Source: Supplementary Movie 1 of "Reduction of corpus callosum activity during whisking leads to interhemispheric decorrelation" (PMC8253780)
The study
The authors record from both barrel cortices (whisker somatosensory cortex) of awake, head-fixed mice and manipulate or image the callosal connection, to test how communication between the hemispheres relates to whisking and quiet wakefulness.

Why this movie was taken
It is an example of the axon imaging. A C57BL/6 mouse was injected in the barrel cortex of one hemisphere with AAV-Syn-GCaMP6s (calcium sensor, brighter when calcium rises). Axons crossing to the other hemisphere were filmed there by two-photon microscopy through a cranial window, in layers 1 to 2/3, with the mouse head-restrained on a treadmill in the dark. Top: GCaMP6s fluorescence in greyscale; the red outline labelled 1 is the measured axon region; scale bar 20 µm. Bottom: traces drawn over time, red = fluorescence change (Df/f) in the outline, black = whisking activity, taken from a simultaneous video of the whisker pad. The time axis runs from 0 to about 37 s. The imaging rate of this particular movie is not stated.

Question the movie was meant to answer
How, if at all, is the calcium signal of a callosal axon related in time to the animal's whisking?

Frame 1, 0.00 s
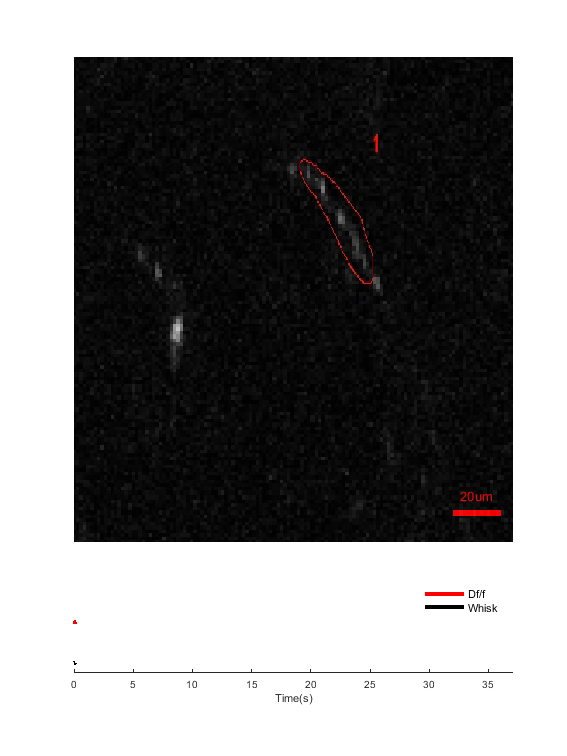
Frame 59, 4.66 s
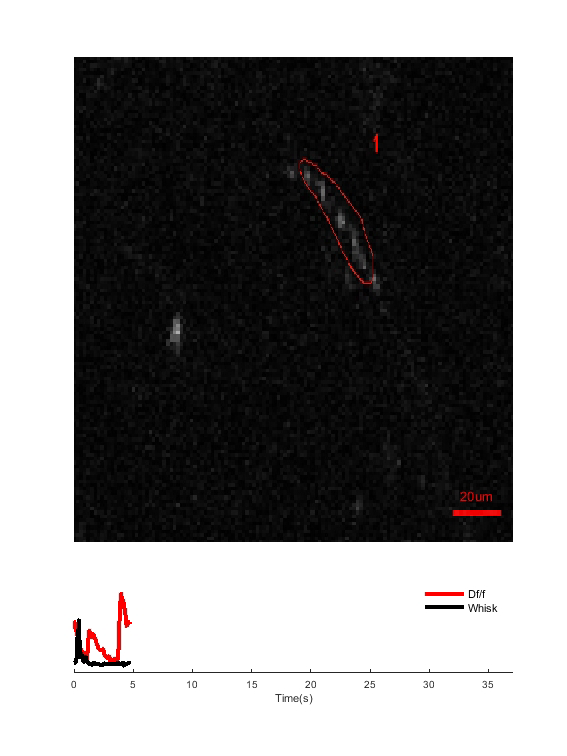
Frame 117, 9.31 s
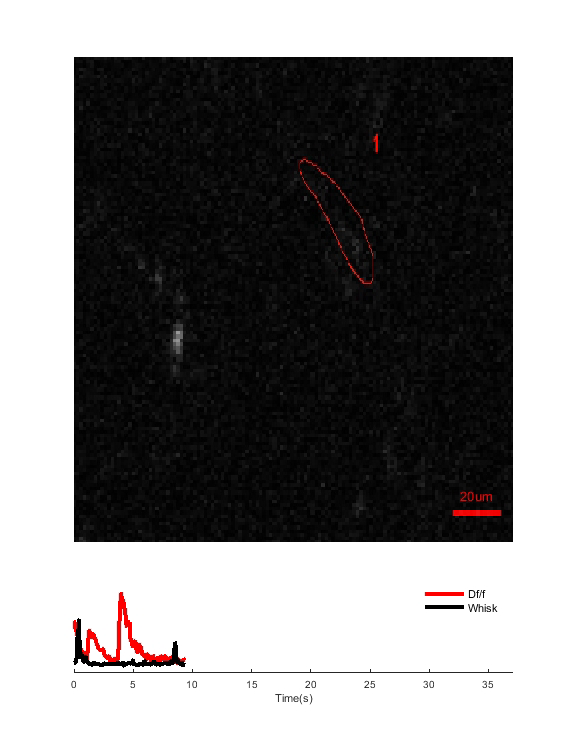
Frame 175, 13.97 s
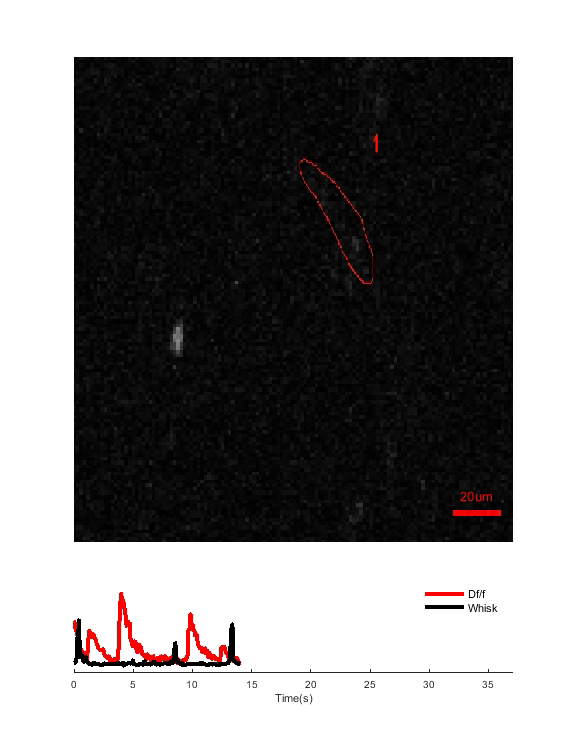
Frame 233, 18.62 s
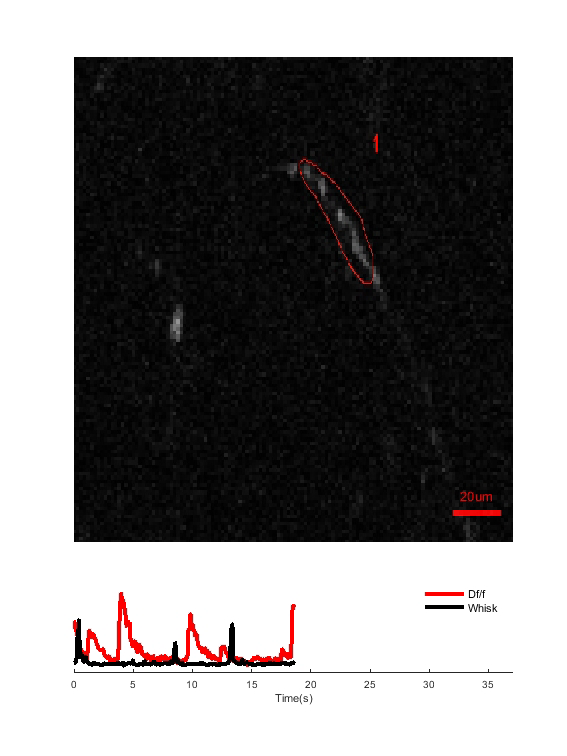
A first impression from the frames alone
Callosal axon bursts only while the whiskers are still; whisking and bursting largely alternate. Seen: every large transient (about 1.2, 3.7, 9.5, 18.4, 20.5, 22.5 and 34.6 s) starts with the whiskers almost still. No whisk, including the strong one near 24 s and the repeated bursts at 28-30 s, immediately evokes a transient. Known: barrel cortex pyramidal cells show large slow fluctuations in quiet wakefulness that shrink during whisking. Inference: this interhemispheric channel may be used mainly during rest, so the two barrel cortices would be coupled by behavioural state rather than by sensory feedback. Most whisks met calcium that was already low or falling, so active suppression is not shown, and the difference is only borderline against shuffled whisk times.

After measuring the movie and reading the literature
Cross-brain nerve fibre fires mostly between whisker movements
In this 37-second example, 6 of 7 clear activity bursts in one nerve fibre linking the two halves of a mouse's brain began outside whisker movements, a pattern the source paper already reports on average across 45 such fibres and one that the burst timings in this film alone do not separate from chance.

The pattern is visible, but the movie alone does not establish it, and it is the source paper's headline result.

The test that the word 'only' needs came out against it. Of seven detected transients in the outlined axon, six start outside whisking, or all seven at a stricter threshold. Whisking fills about 18% of the film, so chance alone predicts only about one in-whisk start (p = 0.66 or 0.32). Ten onsets read by eye give p = 0.37 or 0.19.

Signal level says more. In five of six whisks the outlined axon stays dim; the first whisk overlaps a bright transient that is already decaying. Whisk against quiet, the drawn trace is 10.9 vs 22.0 (p = 0.04) and my pixel measurement 13.7 vs 16.2 (p = 0.07). Without the first 1.1 s no shifted alignment gives so low a value, but that exclusion was made after the fact. Of the five later whisks, two met baseline calcium and three met falling calcium. Suppression is therefore not seen, as the first reader said.

Motion is a fair worry, raised by a referee for this movie. The image does move vertically and position correlates weakly with signal (r = -0.24), but compensating changes the result little. Movement in depth is untested. The paper's GFP axons do not follow whisking (15 axons, 2 mice).

Two details were missed. The plotted calcium leads the picture by 0.16 s early and 0.48 s late, so timing finer than half a second is unsafe, though correcting it leaves the difference (p = 0.06). An unmeasured process at the left shows no reduction (p = 0.75), but only one of its four events starts in a whisk, which is also chance.

The paper's Fig. 5 quantifies the effect in 45 axons from 5 mice: 29% higher activity in quiet, mean modulation index -0.187, with some axons going the other way. Local cells show a weak positive relation (Supplementary Fig. 13). Silencing callosal terminals lowers interhemispheric correlation strongly in quiet and slightly in whisking (Fig. 4). 'Used mainly during rest' is thus the authors' conclusion, from evidence this movie lacks. The nearest independent paper opened, PMC10263341, shows reduced slow fluctuations in barrel cortex excitatory cells during whisking.

Verdict: observation partly confirmed for one axon; interpretation carried by the paper, not by this movie; nothing new.

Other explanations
Chance overlap of sparse bursts and sparse whisks in a chosen example (about 25% for this movie, not for the paper). For: onset p = 0.19-0.66. Against: level difference and population result.

Motion or focus loss (about 10% as a main contributor; it may overlap with the others). For: blob position correlates with the outlined signal, r = -0.24, and r = -0.27 in quiet low-signal frames; mean position differs between whisk and quiet, 333.0 vs 330.5 px. Against: following the motion, or taking the maximum over +/-15 px, changes the means little (14.3/16.5 and 15.0/17.4) and uncovers no transient in whisks 2-6; GFP axons do not correlate with whisking (Supplementary Fig. 12), though that control is 15 axons in 2 mice. Depth motion in this movie is untested.

Indicator decay: accounts for the falling signal in 3 of 5 later whisks, so it removes the case for active suppression but not the lack of new bursts.

Picture/plot clock mismatch: real, up to 0.48 s, but correcting it leaves the difference (p = 0.06). Which clock is right for whisking is unknown.

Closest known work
PMC8253780 (source, opened): the same result and the same movie, with 45 axons and controls. Nothing of biological substance is left as new; what I add is that this movie's onset timing is at chance, a plot lag, and an unmeasured second process.

PMC10263341 (opened): nearest independent paper; slow (1-10 Hz) membrane potential fluctuations of barrel cortex excitatory neurons shrink during whisking. It concerns cell bodies, not callosal axons, and excitatory cells depolarise on average.

PMC6063730 (opened): layer 2/3 barrel cortex; in somatostatin cells firing falls in active states while parvalbumin cells depolarise; inhibitory cells, not callosal axons.

PMC10860602 (opened by word search only, no match): interareal inputs to barrel cortex in whisking.

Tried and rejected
Motion as the cause: ROI following the blob and maximum over +/-15 px changed little. Repeated frames: none. Global brightness change: no events in a background patch. Plot lag as the cause: correction leaves p = 0.06. Rebound after whisks: pixel signal rises within 1 s after 2 of 5 testable whisks at most (slightly at 8.3 s and at 27.8 s), falls after the others, so not claimed; the last whisk ends at the end of the film. Left process as a whisk-driven axon: 1 of 4 onsets, chance. My first automatic ROI mask was empty and was replaced by a hand-traced polygon, r = 0.92-0.95 with the drawn trace after lag correction.

